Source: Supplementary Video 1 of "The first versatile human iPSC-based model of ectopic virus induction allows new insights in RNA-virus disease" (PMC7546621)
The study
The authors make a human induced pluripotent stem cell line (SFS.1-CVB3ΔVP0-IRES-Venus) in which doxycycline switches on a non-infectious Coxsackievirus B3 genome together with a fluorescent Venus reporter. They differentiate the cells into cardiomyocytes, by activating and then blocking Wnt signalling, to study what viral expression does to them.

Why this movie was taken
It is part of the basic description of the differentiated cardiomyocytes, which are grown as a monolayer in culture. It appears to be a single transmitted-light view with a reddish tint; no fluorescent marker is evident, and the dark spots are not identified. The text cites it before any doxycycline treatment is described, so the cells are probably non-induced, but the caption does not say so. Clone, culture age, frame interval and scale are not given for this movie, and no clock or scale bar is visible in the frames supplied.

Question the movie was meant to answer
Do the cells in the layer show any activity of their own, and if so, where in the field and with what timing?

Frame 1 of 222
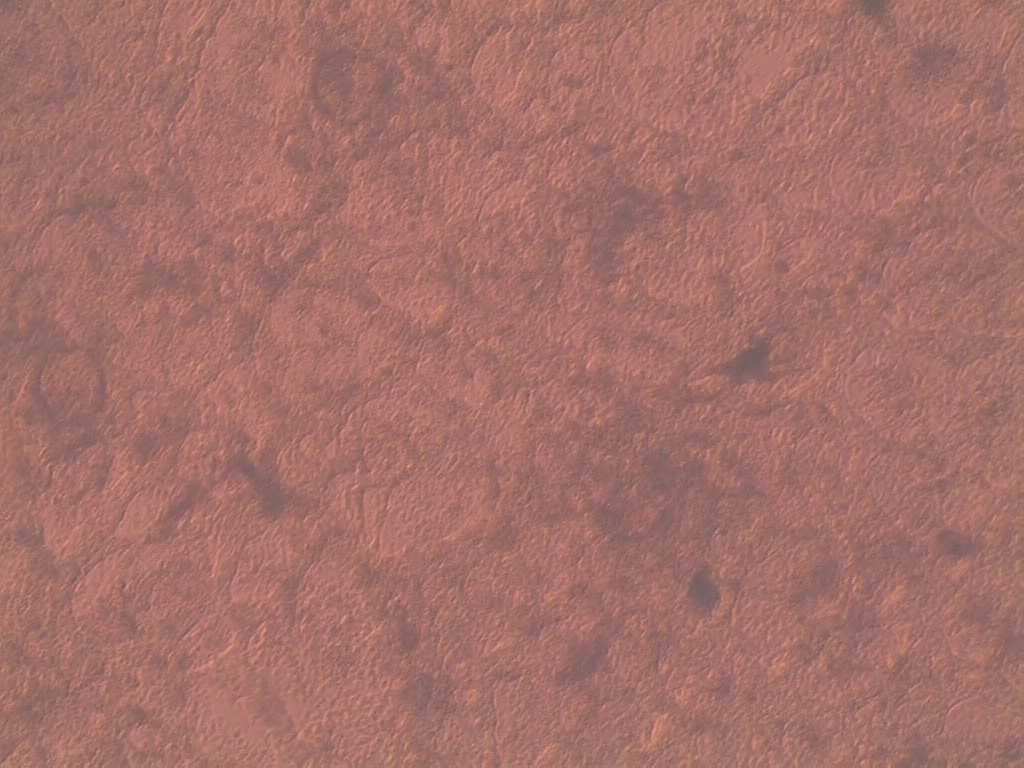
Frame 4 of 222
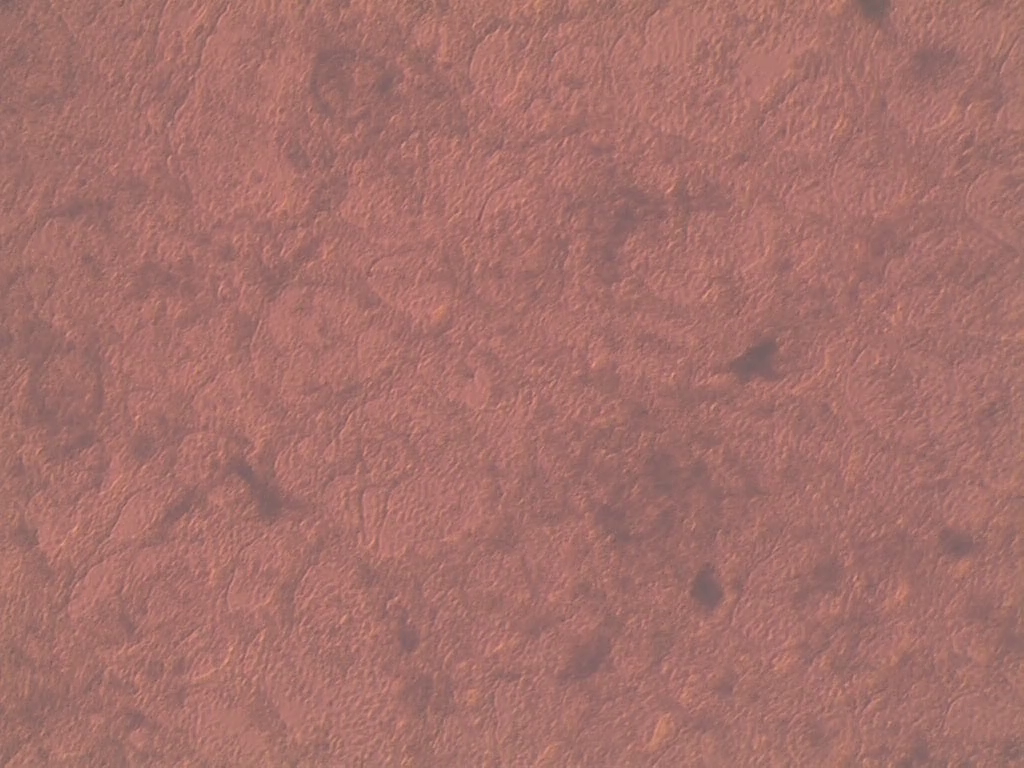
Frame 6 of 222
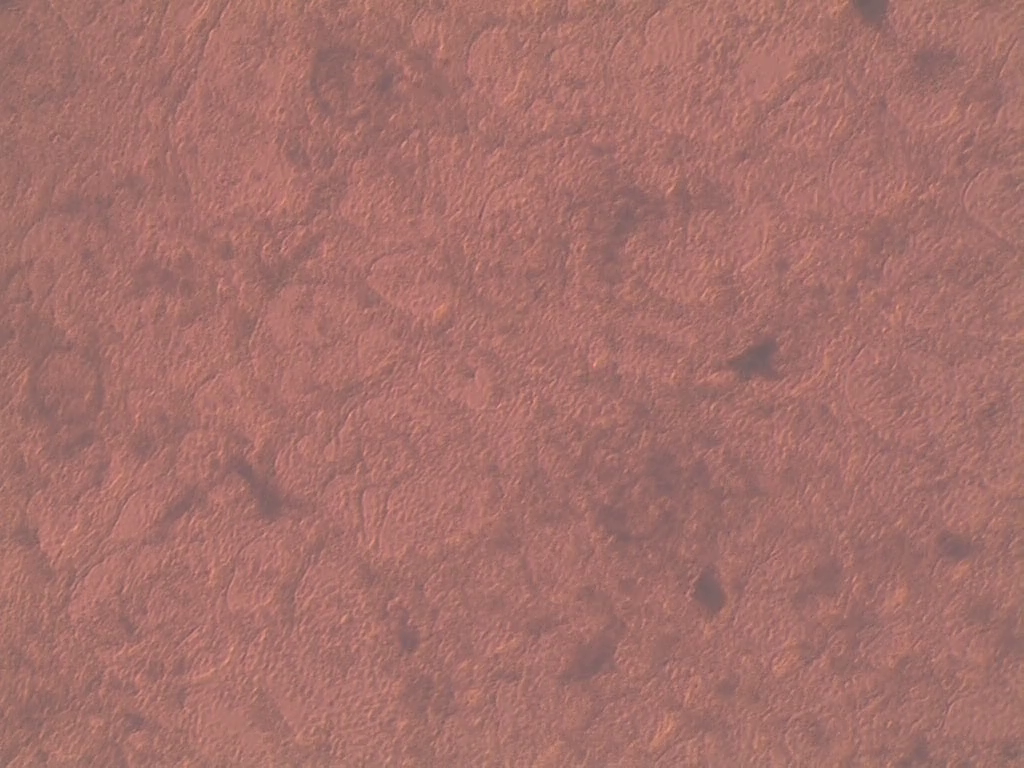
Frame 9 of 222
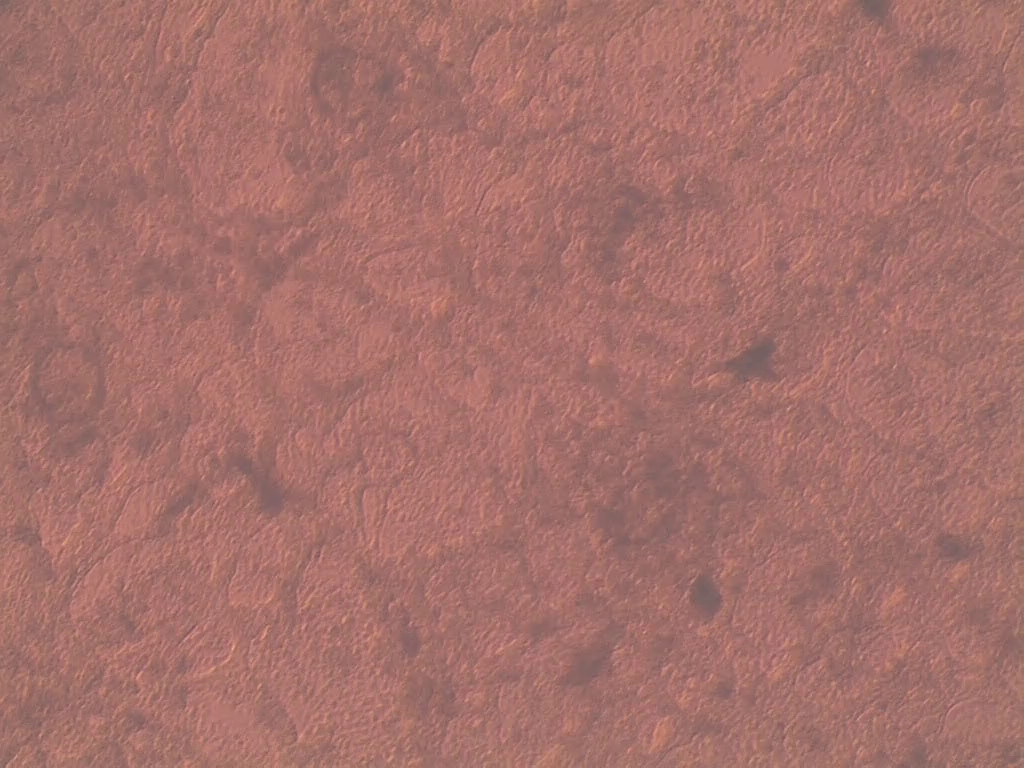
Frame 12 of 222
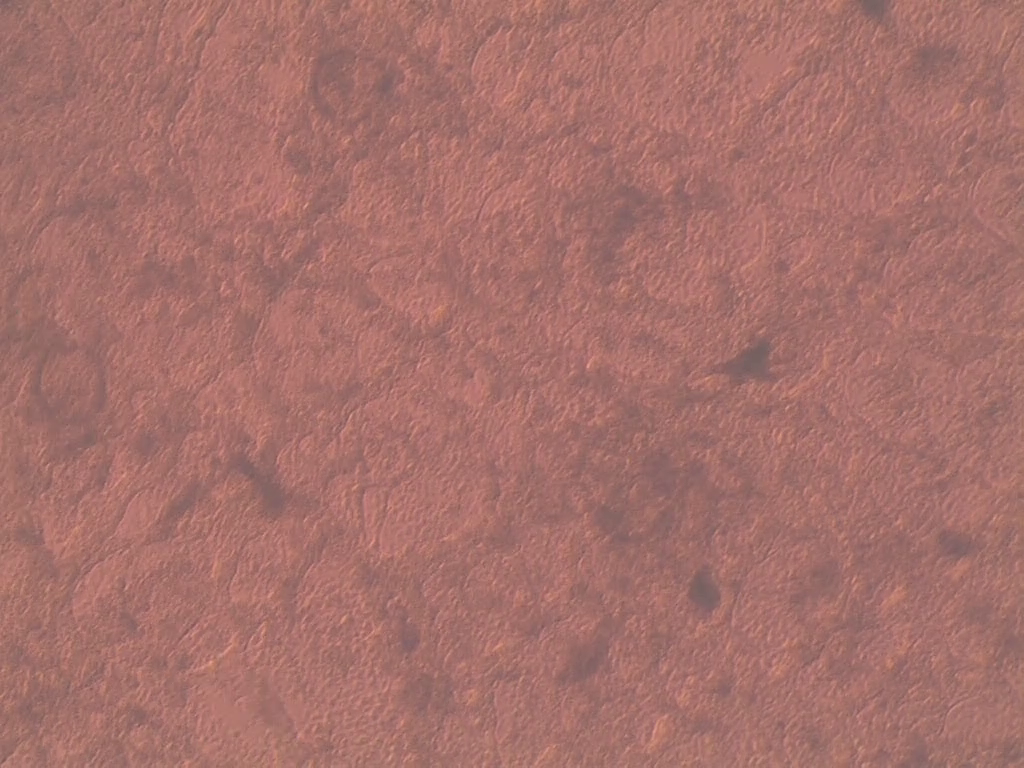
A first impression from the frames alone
One beat takes most of a cycle to cross a single microscope field. Frames: the elongated body moves nearly seven frames after the outer margin in a cycle of about 10.65 frames, so the two sides are near opposite phases. Known: well-coupled iPSC-cardiomyocyte sheets usually contract almost together across a small field. Inference: conduction is slow, winding, or interrupted by weakly coupled or non-cardiac cells. The important alternative is undersampling: if frames are spaced longer than a beat, both the period and the apparent direction could be false. Either answer changes how this preparation can serve as a baseline for viral effects.

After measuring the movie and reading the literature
Beat crosses heart-cell layer slowly, never in unison
In one movie of a sheet of stem-cell-derived heart cells the beat never happens everywhere at once: in all nine two-beat windows examined, different parts of the picture shorten in the same fixed order spread over most of a beat interval, though why it is so slow was not tested.

What cannot be tested comes first: the movie has no published frame rate or pixel size, no voltage, calcium or staining map of this field, and no second non-induced movie. Speed, electrical cause and repeatability are therefore open.

The observation itself holds in this one field. I tracked local motion, converted it to local shortening, and folded the 21 beats onto one cycle. The layer beats every 10.63 frames with 1.2% variability. It is never still, and peak shortening occurs at every phase of the cycle: 27/32 is needed to hold 90% of the moving area. At 13 sites, in nine two-beat windows, timing varied by only 0.1-0.5/32. Shortening appears first at the right, then upper and lower right, top, left, bottom, centre and lower left. Right side to elongated body is about 6-7.6 frames, close to the reader's estimate. The corner farthest along is in the same phase as the right; that it lags by a whole beat is inferred from the intermediate order. Local darkening gives the same map (coherence 0.91 against 0.57 for the 99th percentile of shuffled maps), though from the same pixels.

The undersampling worry is weakened, not closed. Playback steps are uneven, and the beat advances 0.060 cycle in short and 0.111 in long steps, as expected for frames dropped from a faster source. A mirror solution survives only if the source caught almost exactly one frame per beat. Shortening is steeper than relaxation over 85% of the moving area, but four of 13 sites rise slowly.

Why the beat is spread out was not tested. A winding path through a patchy layer fits the low-motion strip. Passive pulling on a rigid dish can also shift local contraction (PMC9299844).

Re-entry remains a minority reading. For it, the lower loop winds in 71 of 72 overlapping tests. Against it, the right edge leads the adjoining interior, the centre-to-right sequence is not monotonic, upstroke jumps there, the upper loop is unstable, the vortex fit ends at its search corner, and 42-50% of arbitrary loops also wind.

In Video 2, 252-283 of 307 selected blocks start in the same frame in each of four events, but compression may contribute and it is not a matched control.

The paper uses the video only to say the cells are spontaneously active; Figs 2 and 3 hold no activation map. Unstable fronts and re-entry in such layers are known (PMC7210299). What is new is only this measured example.

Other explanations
(1) Undersampled or reversed faster event: about 5%. Against: the longer steps nearly double the phase, twitch asymmetry, 1.2% inter-beat CV. For: no metadata; sampling almost exactly once per beat stays possible; 23% of strongly moving area rises slower than it falls.

(2) Passive pulling on a rigid dish making a nearly synchronous beat look out of phase: about 10% as the whole story. For: PMC9299844 saw multiphasic contraction with identical action potentials; displacement phase here is indeed geometry-dependent. Against: ordered progression through every phase, matched by darkening and mostly by upstroke.

(3) Focal or incoming wave from beyond the right edge (more likely) versus (4) re-entry within the field (about 30% overall). Against re-entry: right edge (27) precedes right interior (31); shortening upstroke jumps from 14-15 to 24.5 between centre and right; centre-to-right peaks are not monotonic (22, 25, 23, 22, 24, 25, 30 at x 352-736); the upper vortex changes with smoothing and sampling (-2, 0, +1 or -1); 42-50% of arbitrary loops of similar size also wind +/-1; the vortex-pair fit beats a plane wave (0.66 v 0.57) only with more free parameters and its upper centre sits at the corner of the search grid, away from the observed singularity. For re-entry: the lower loop winds +1 in 71 of 72 window tests (nine windows, two loop sizes, four maps of the same motion, so not 72 independent tests), and no part of the cycle is silent.

(5) Drift, focus or splice artefact: <1%; periodic, with locally different directions.

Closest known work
Nearest opened: PMC7210299: hiPSC-cardiomyocyte layers with wavefront instabilities and possible re-entry where coupling is heterogeneous, by optical mapping. Same cell class and proposed cause; differs in paced, mm-cm-scale, dye-based.
PMC4452796 (opened): spontaneous re-entry in neonatal rat monolayers, stable 255 ms period with a slow segment; calcium mapped.
PMC7511828 (opened): dye-free motion vectors plus field potentials in hiPSC sheets; same readout, opposite result (synchronous movement, 1 ms isochrones), and warns that contraction order need not follow electrical order.
PMC9299844 (opened): multiphasic contraction on rigid dishes with identical action potentials; main mechanical rival.
PMC7070090 (opened): spontaneous re-entrant waves in hiPSC tissue rings.
PMC10487143 and PMC10604593, opened reviews: low conduction velocity favours re-entry; monolayers host rotors. Kadota 2012 seen only as a citation in a check.
Left as new: only the measured map of this one published movie, i.e. that a paper's example of spontaneous activity shows a stable contraction order spread over most of a cycle within one microscope field.

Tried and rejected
Displacement phase as activation clock: depends on pulling geometry. Skewness-signed displacement: patchy. Frame-difference energy: dominated by uneven playback steps, later used as the sampling test. Phase singularities or loop winding as proof of a rotor: unstable for the upper loop and common in arbitrary loops. Vortex-pair fit: grid-corner optimum and extra parameters. Speed in cm/s and beats per minute: not derivable without frame rate and pixel size. Not run: which region leads a timing fluctuation; per-site jitter (up to 0.5/32, 1.6% of a cycle) is as large as beat variability (1.2%), so it would have little power.

